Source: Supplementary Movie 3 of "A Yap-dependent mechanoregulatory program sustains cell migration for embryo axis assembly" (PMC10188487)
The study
The authors work on gastrulation in medaka fish (Oryzias latipes), the period when cells gather at the dorsal midline and the body axis forms. They ask what the transcriptional regulators Yap1 and Yap1b, known in other settings to respond to mechanical cues, do in this process, using mutants, reporters, drugs and live imaging.

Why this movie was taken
It follows a Yap activity reporter in a living, otherwise wild-type embryo. The transgenic line 4xGTIIC::GFP carries a Tead-responsive enhancer driving GFP; Yap acts on genes through Tead proteins, so green brightness is used as a readout of Yap/Tead transcriptional activity. There is no separate marker for nuclei or membranes. Single panel, confocal time-lapse; related stills in the paper are from stages 15 to 17. The printed clock runs from 00:00 to 05:52, read as hours:minutes (89 frames, so about 4 min apart; the unit is inferred). Scale bar 100 µm. The orientation of the embryo is not labelled in the frames.

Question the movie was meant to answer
Where in the gastrulating embryo is the Yap/Tead reporter active, and does its distribution change over time?

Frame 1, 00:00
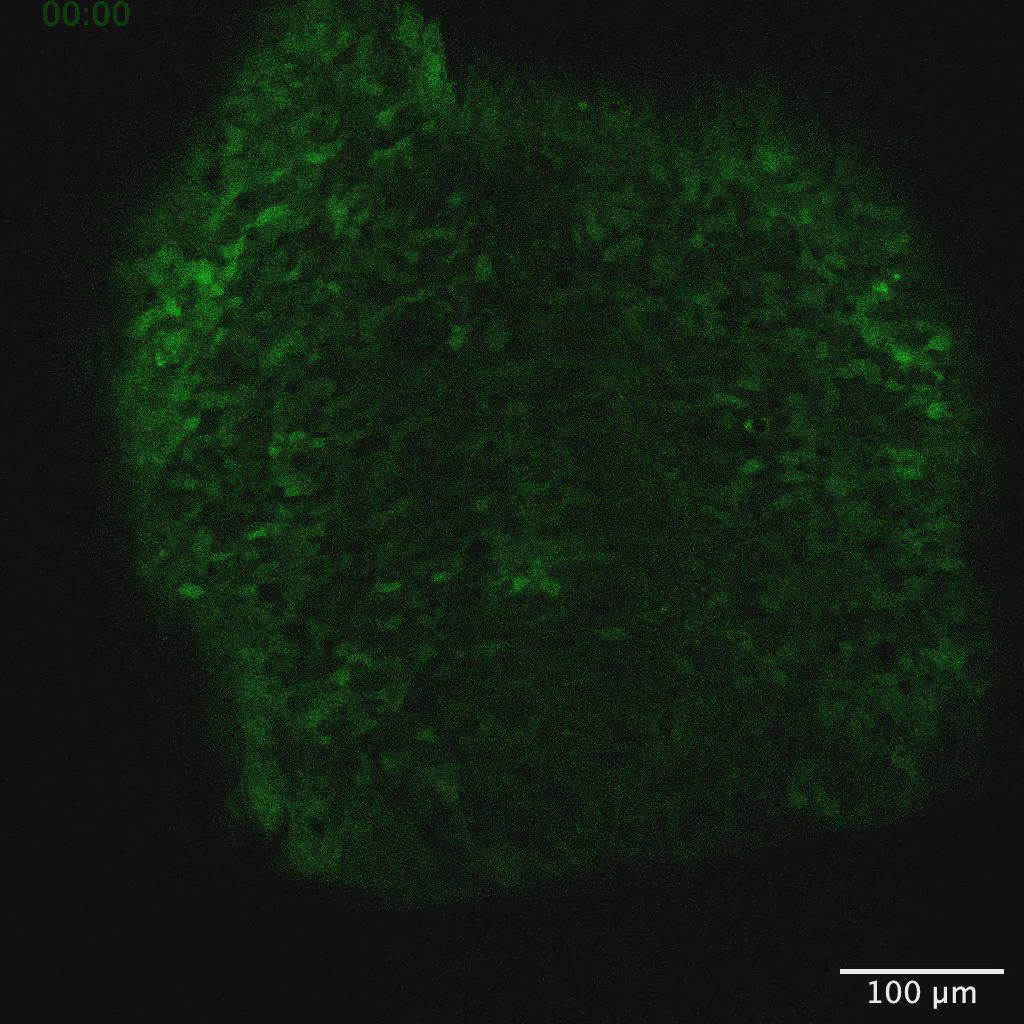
This is a medaka gastrula, in which a sheet of cells spreads over the yolk while cells from both flanks migrate and intercalate toward the dorsal midline, narrowing and lengthening the tissue into the body axis. Yap1 and Yap1b are co-activators: in other settings, Hippo signalling holds Yap in the cytoplasm, whereas tension, spreading or low crowding lets it enter the nucleus and bind Tead. Here Tead-bound enhancers drive GFP, so each cell's brightness reports its recent Yap/Tead transcription. GFP takes time to mature and then persists, for hours even in the destabilized form used in a zebrafish 4xGTIIC line (PMC4582179); which form this medaka line carries is not stated. The signal therefore lags behind activity and travels with a cell as it moves. The movie asks which cells are active and whether they change place.

At the start, reporter activity is low and mosaic. The strongest cells lie in clusters on the two opposite flanks, while the broad region between them is dim apart from a few isolated positive cells and one small group. Many flank cells are separate and irregular or elongated, as expected of loosely packed, migrating mesenchyme, though one frame cannot show movement. The dim centre is probably the future axis region, but orientation is unmarked, and the curved embryo may put different layers in focus at centre and flank. Neighbours of unequal brightness argue that depth alone does not explain the pattern.

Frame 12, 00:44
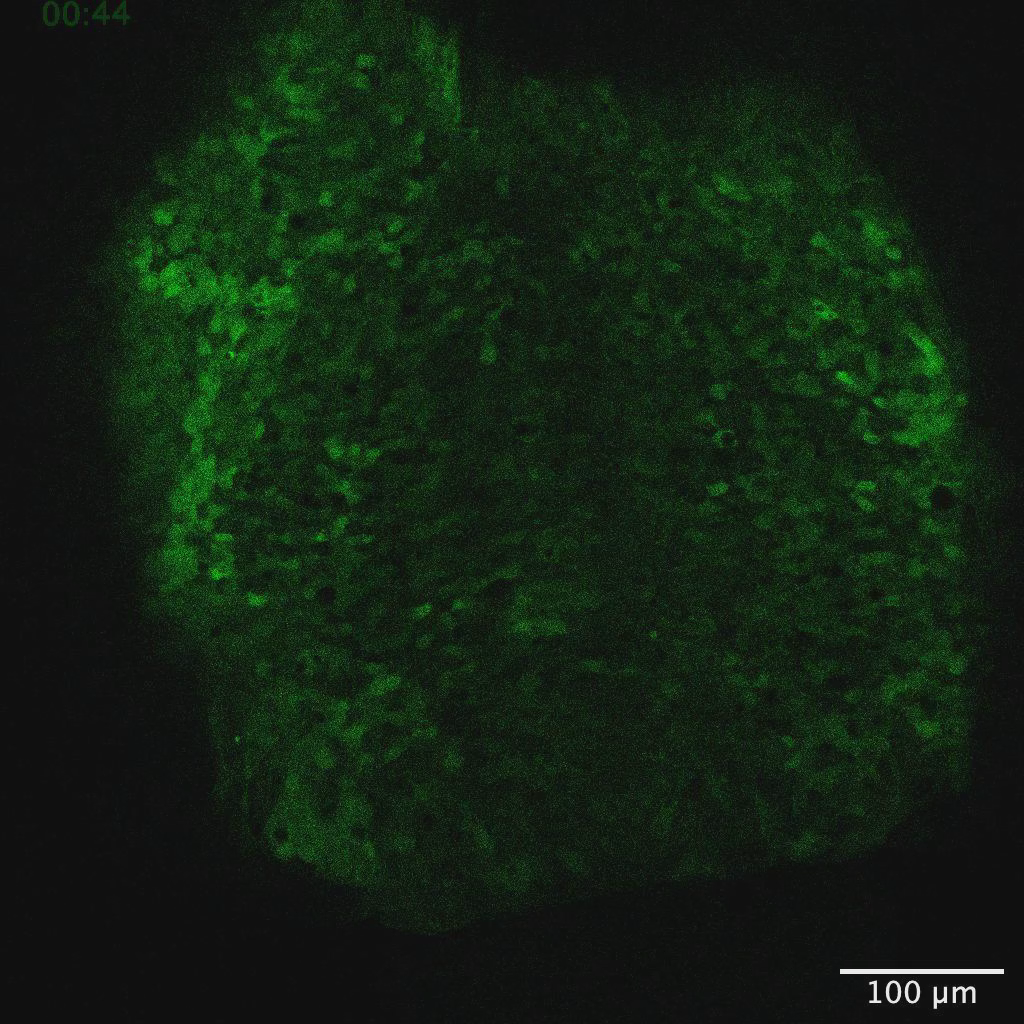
Reporter-positive cells on both flanks are now converging toward the dim central region, which supports its being the future dorsal midline. Tissue on one flank shifts inward by roughly 35-40 µm in 44 minutes, while a ring-shaped cell and its neighbour on the opposite flank move inward about 20 µm. Opposing movements cannot come from simple embryo drift. Cells at every level also share a shift of about 8-16 µm along the presumed axis; because it is nearly the same from end to end, most of it is probably drift, not extension.

One flank now carries a nearly continuous band of positive cells, and new bright, elongated cells occupy the other margin. Migration from more lateral tissue probably supplies many of them, with GFP carried along, though new transcription may add to it. The first flank alone loses about a third of its signal at 00:24 and regains it by 00:28, too fast for GFP turnover; the opposite flank dips slightly one frame earlier. Such regional dips limit brightness comparisons.

The centre stays mostly dim, and its one small group is fainter, through either dilution or loss of focus. So far, active cells are approaching the midline rather than the midline switching on.

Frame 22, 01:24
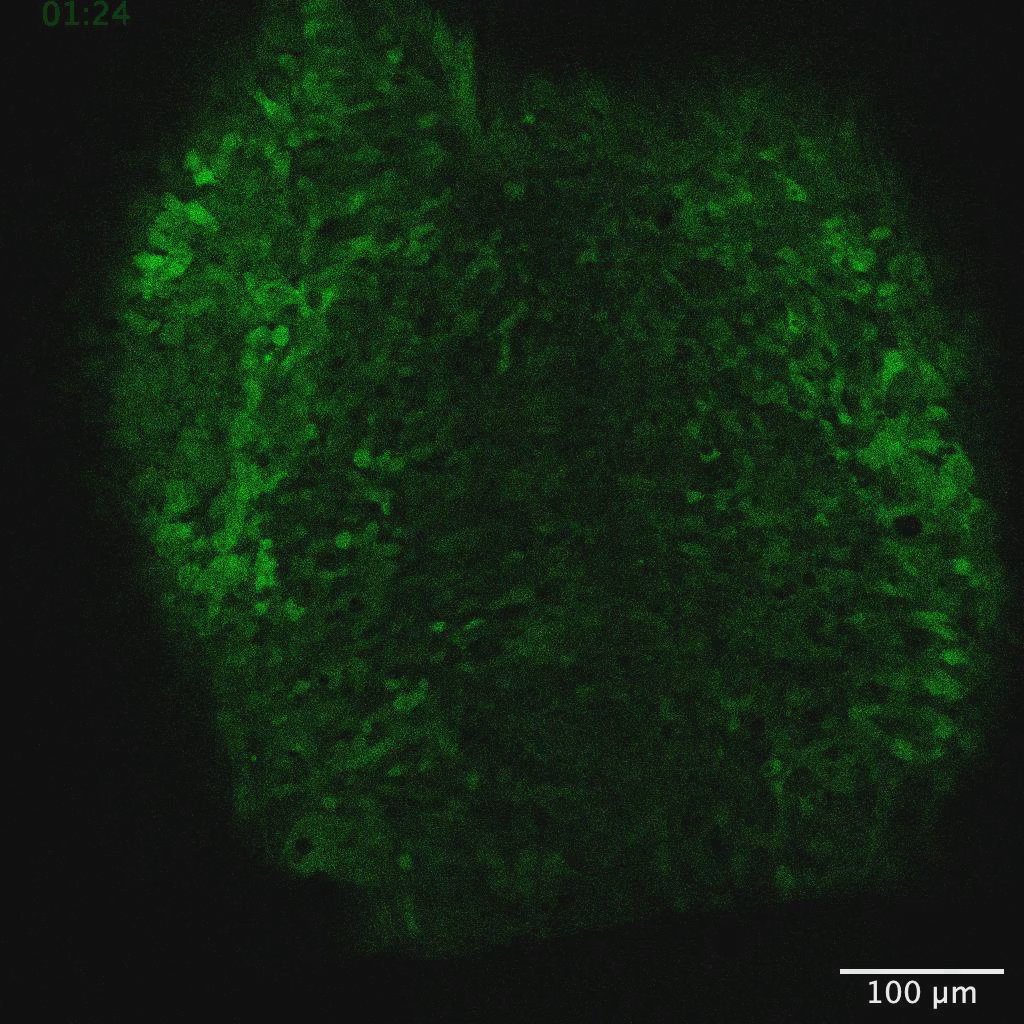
Convergence is now visibly graded: reporter-positive cells farther out move inward faster than those nearer the midline. On one flank the band advances about 20-25 µm in 40 minutes, the scattered group ahead of it about 15-20 µm, and an isolated cell near the centre about 10 µm. The opposite flank moves inward too, its ring-shaped cell by about 12 µm. This is slower than over the first 44 minutes. Foreshortening on the curved embryo would hide lateral movement, not exaggerate it.

Rear cells gaining on front cells narrow the tissue between them, and the tissue now also lengthens: on the opposite flank, cells near one end of the presumed axis shift about 7 µm along it and those near the other end about 15-18 µm. Narrowing with lengthening is what convergence and extension predicts; intercalation is probable but not resolved, and a tilting embryo could add to the difference.

Behind the band, a fresh cluster of strong cells occupies the margin, and more elongated positive cells line the other flank, many with their long axes toward the midline, as expected of directed migration. Flank tissue followed as it moves gains about a tenth in signal, against a few per cent at the midline, so arrival is joined by GFP accumulation, denser packing or better focus. The central group has all but vanished, and the midline remains dim.

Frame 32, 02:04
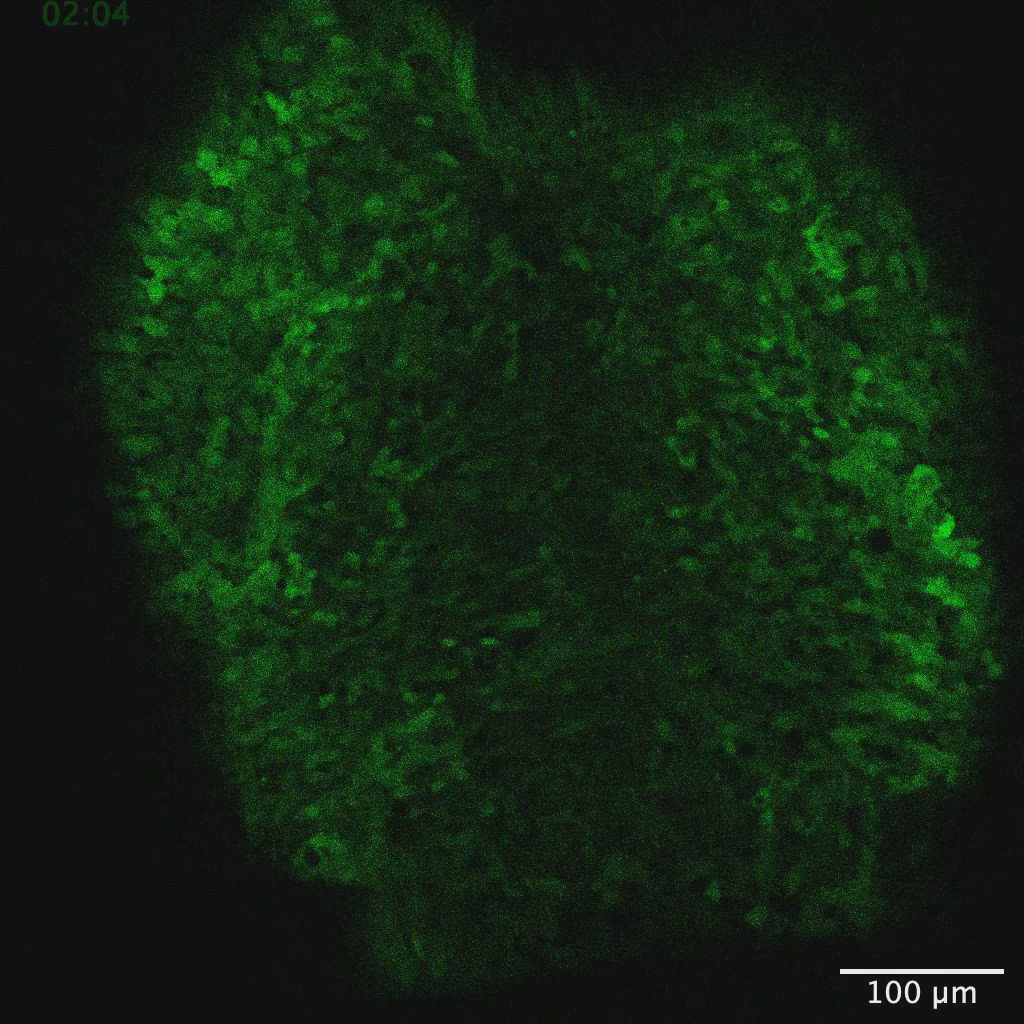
Convergence continues on both flanks. The positive band and a cell cluster at its end move inward about 15-20 µm and the tissue just ahead about 13 µm, while isolated cells near the centre move only about 3-10 µm, so the dim corridor keeps narrowing. The outermost margin, foreshortened on the curved embryo, moves less in view, about 8 µm on the first flank. On the opposite flank, a small GFP-negative gap moves inward about 17 µm, roughly in step with the positive cells around it. This favours bodily displacement of tissue over a spreading wave of transcription. Cells on that flank also keep separating along the presumed axis, by about 4% per hour, so extension continues.

Strong cells now occupy that flank's margin, appearing progressively. They were probably carried in from farther lateral, although rising Tead-driven transcription is not excluded. Nearby, elongated positive cells form a closely packed, roughly parallel array aimed at the midline. This fits mediolaterally polarized migration and perhaps intercalation, but no neighbour exchange is resolved.

The first flank's band fades by about a tenth in the last few minutes, too abruptly for GFP loss, so a change in light or depth is likelier than falling Yap/Tead activity. The midline shows no clear activation.

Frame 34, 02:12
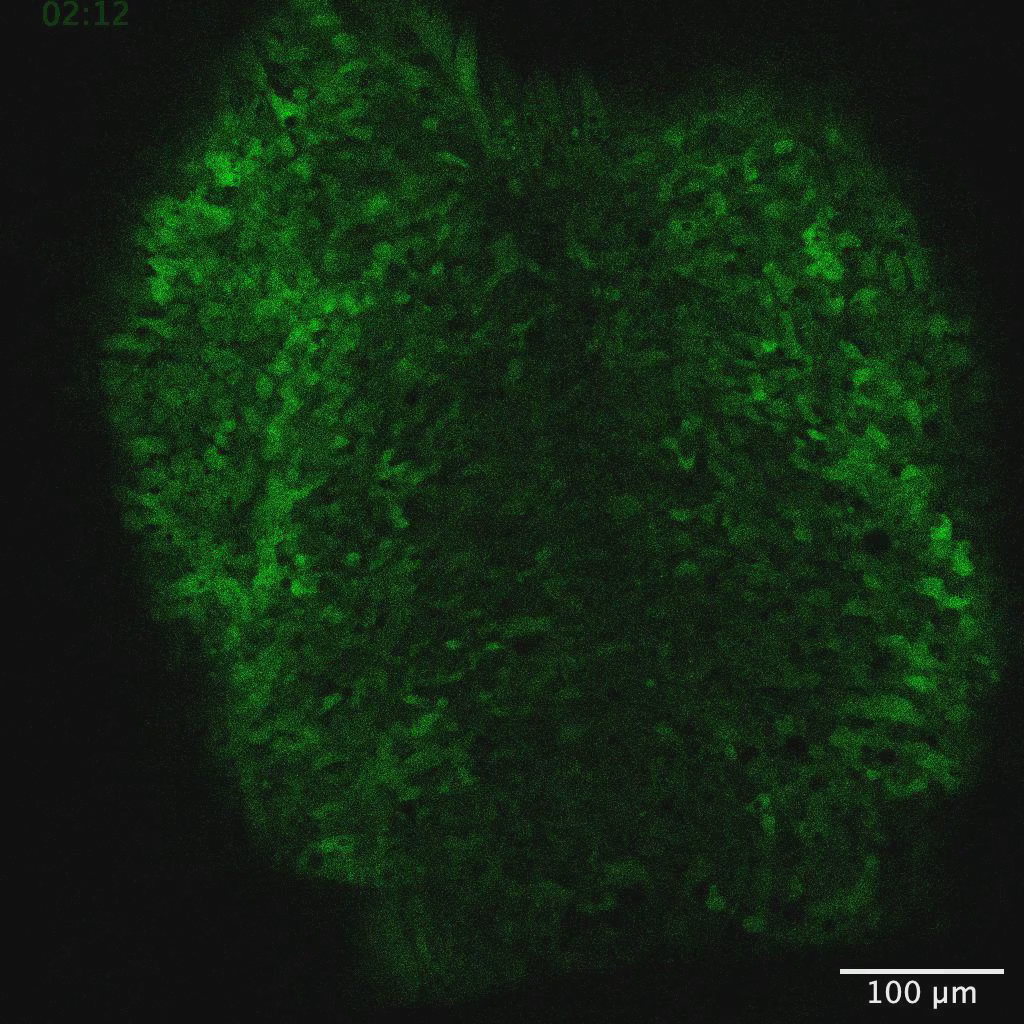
Convergence continues, probably more slowly, with no sign of a new domain of Yap/Tead activity. In 8 minutes, strong reporter-positive cells on both flanks and the GFP-negative gap move only about 1-5 µm inward, while the ring-shaped cell nearer the centre barely shifts. These steps are close to the measurement limit, but their opposing directions fit the graded convergence seen before.

The first flank's band is bright again, with individual cells standing out along it. Recovery within minutes shows that its fading was not lost Yap/Tead activity; a passing change in light or depth explains it better. The opposite margin also dims and partly recovers between consecutive frames, too fast for GFP synthesis or turnover. Several rounded dark profiles become distinct among positive cells on both flanks; they could be reporter-negative cells or spaces between cells, probably revealed by a slightly different optical section. The midline stays dim.

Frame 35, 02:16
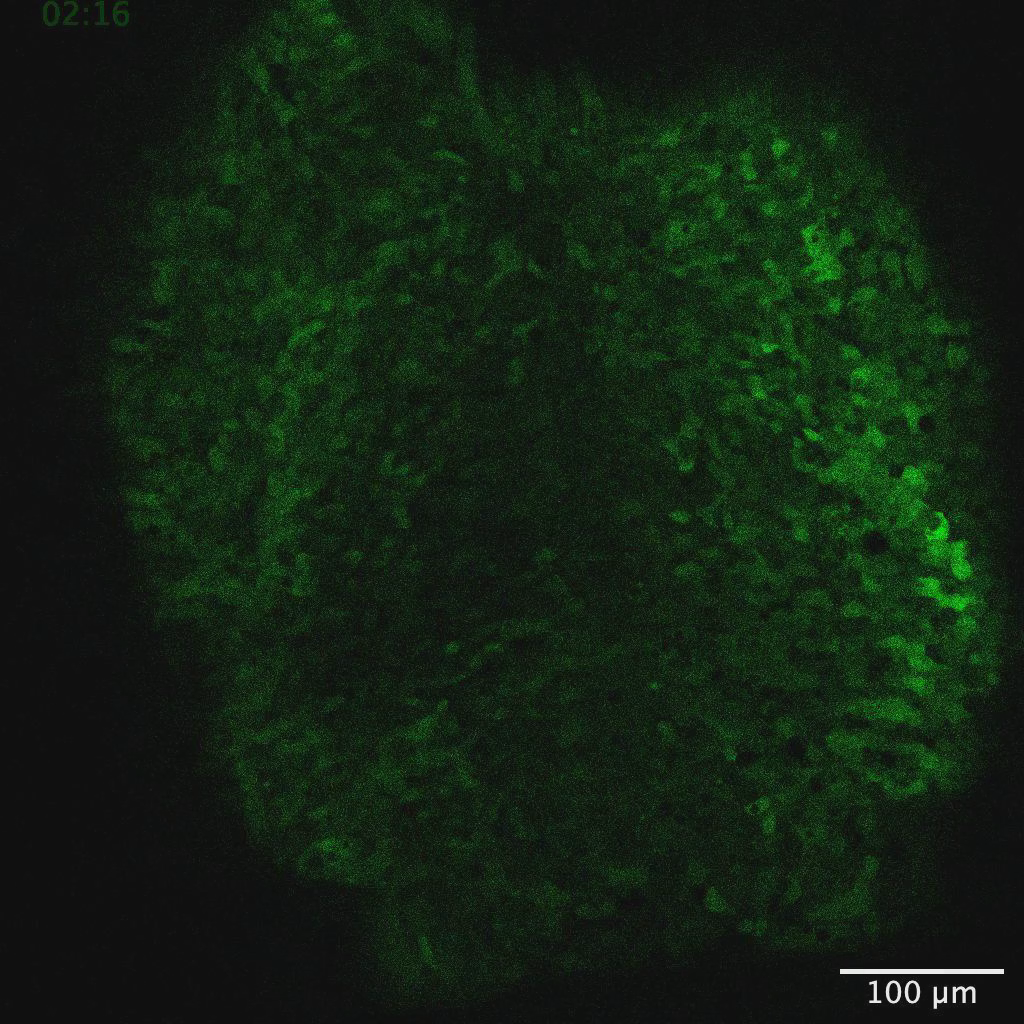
The cells have probably not changed their Yap/Tead activity. In 4 minutes reporter signal falls by almost half across the first flank, band and margin together, while the opposite flank holds steady or looks slightly brighter. GFP could not be lost or made this fast, and laser bleaching should not spare one side. On the dimmed flank most cells remain recognizable, in place and nearly as sharp as before, only fainter. Light from that side was therefore probably weakened or blocked, more than a different depth was sampled; a few profiles along the band do change, including a slender cell that stands out, so a small shift may contribute.

Medaka gastrulae are known for rhythmic surface contractions, which could briefly fold or shade the tissue, but no contraction is resolved here, and an obstruction in the light path would look the same.

Convergence is too small to measure over this step: the ring-shaped cell and the GFP-negative gap stay essentially in place. The midline remains dim, and the left-right imbalance should not be read as asymmetric Yap activity.

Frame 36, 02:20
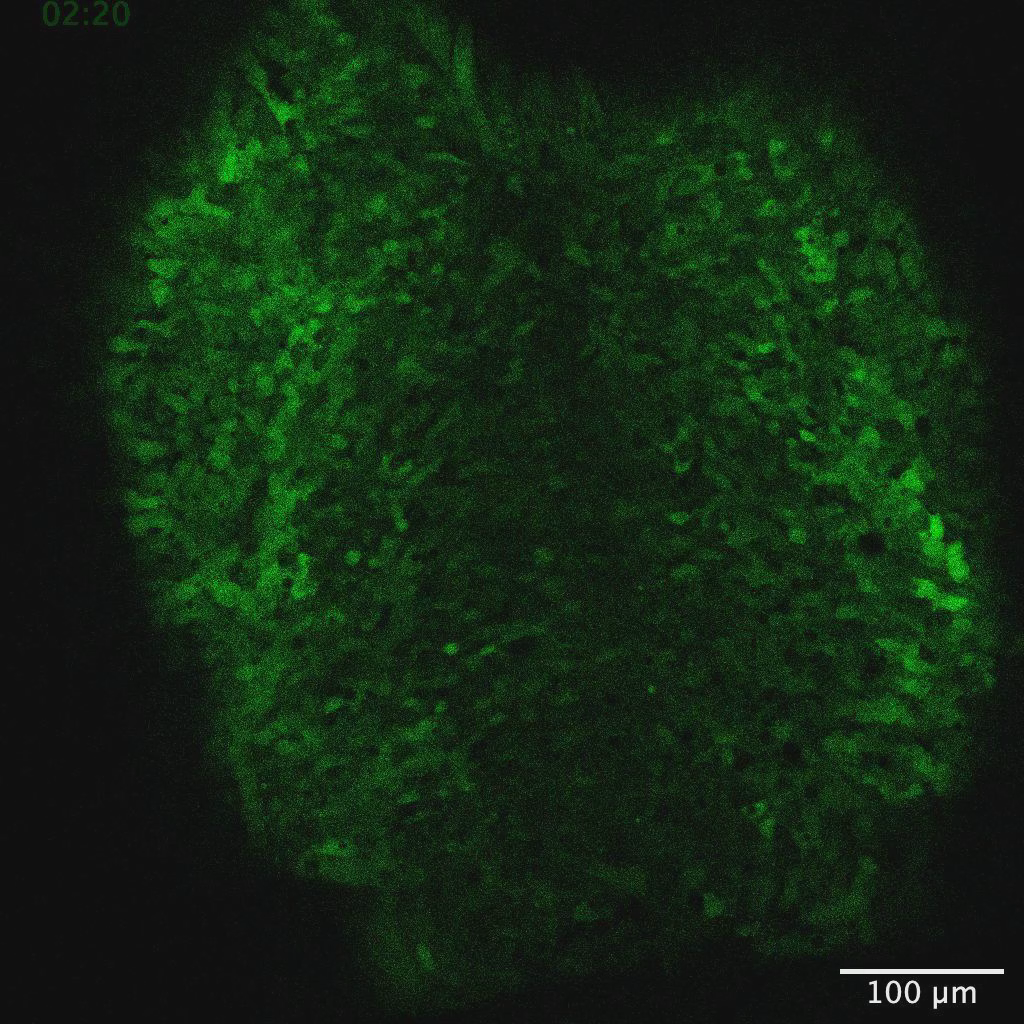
Reporter signal returns across the first flank within 4 minutes, in band and margin alike, far too fast for new Tead-driven GFP to be made and mature. The same cells kept their GFP throughout: most occupy the same places with the same outlines before, during and after the dip. This supports a brief loss of light from that side rather than a pulse of Yap/Tead activity. Some profiles did change: along the band, the slender cell seen at 02:16 is replaced by rounded and branched positive cells around dark profiles, so a small depth shift or cell movement is possible there. Whether a surface contraction, stage movement or an obstruction caused the dip remains open.

With the signal restored, strong cells at the first flank's margin show irregular, branched outlines with tapering extensions, as expected of migrating mesenchyme, though no protrusion is seen growing.

Strong cells and the GFP-negative gap on the opposite flank lie about 3 µm closer to the midline, but the first flank also shifts slightly the same way, so part of this step is drift. The ring-shaped cell barely moves, and the midline remains dim.

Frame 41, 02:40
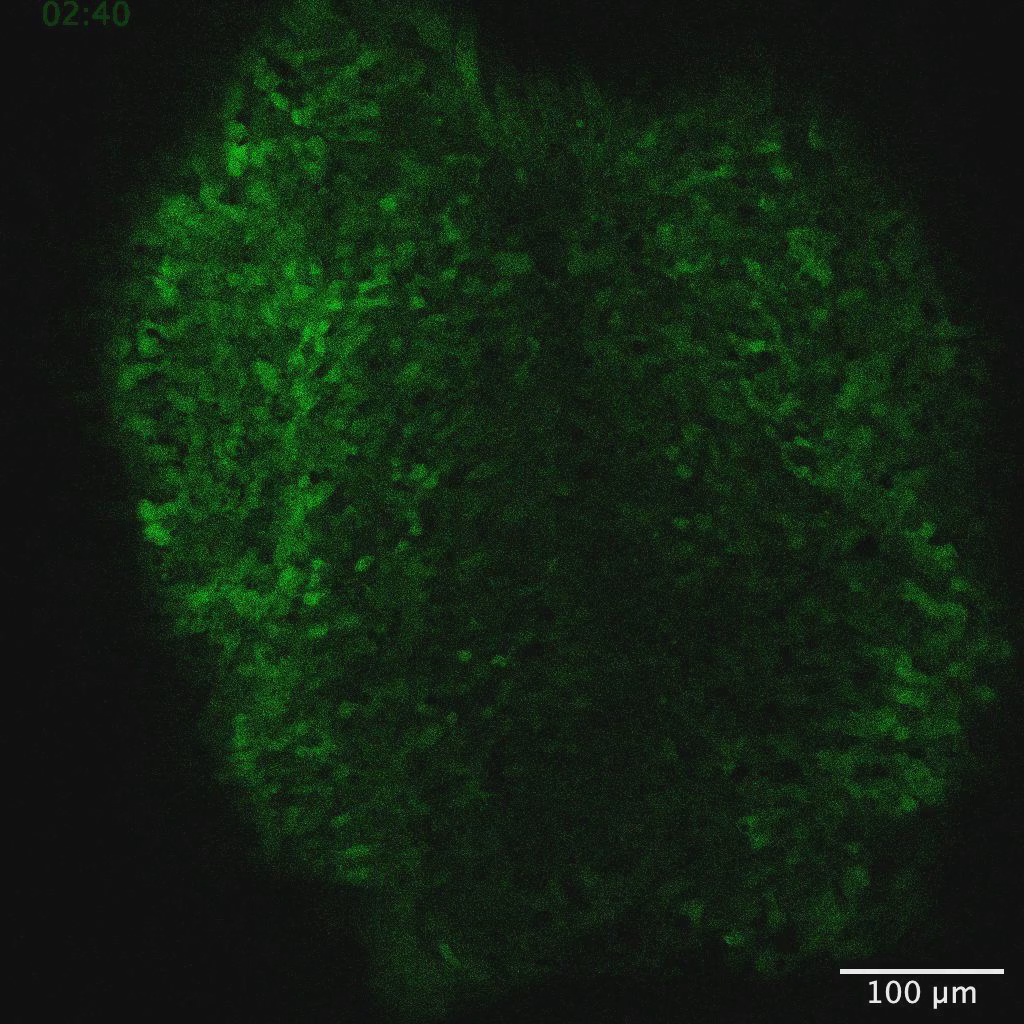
Convergence continues, while the loss of reporter signal on the opposite flank is almost certainly not a loss of Yap/Tead activity. Strong positive cells there persist until 02:36, then lose about a third of their signal together with their dimmer neighbours within 4 minutes, while the first flank stays bright; the midline dims slightly too. The dimmed cells keep their places, outlines and sharpness, so light from that side was probably reduced, as on the first flank at 02:16. That the shadow falls on different sides at different times argues against independent changes in transcription; its source is unresolved.

On the first flank, isolated positive cells ahead of the band move about 6-9 µm toward the midline in 20 minutes. On the opposite flank, the GFP-negative gap moves only about 4 µm and the ring-shaped cell hardly at all. Midline tissue also moves about 4 µm toward the opposite flank, so a small drift probably added to one side's motion and masked the other's, but the distance between the two sets of cells shrinks by several micrometres and the dim corridor still narrows.

Another strong cluster appears at the first flank's margin and persists for several frames, probably carried in from lateral tissue, although it may also have entered focus. The midline shows no activation.

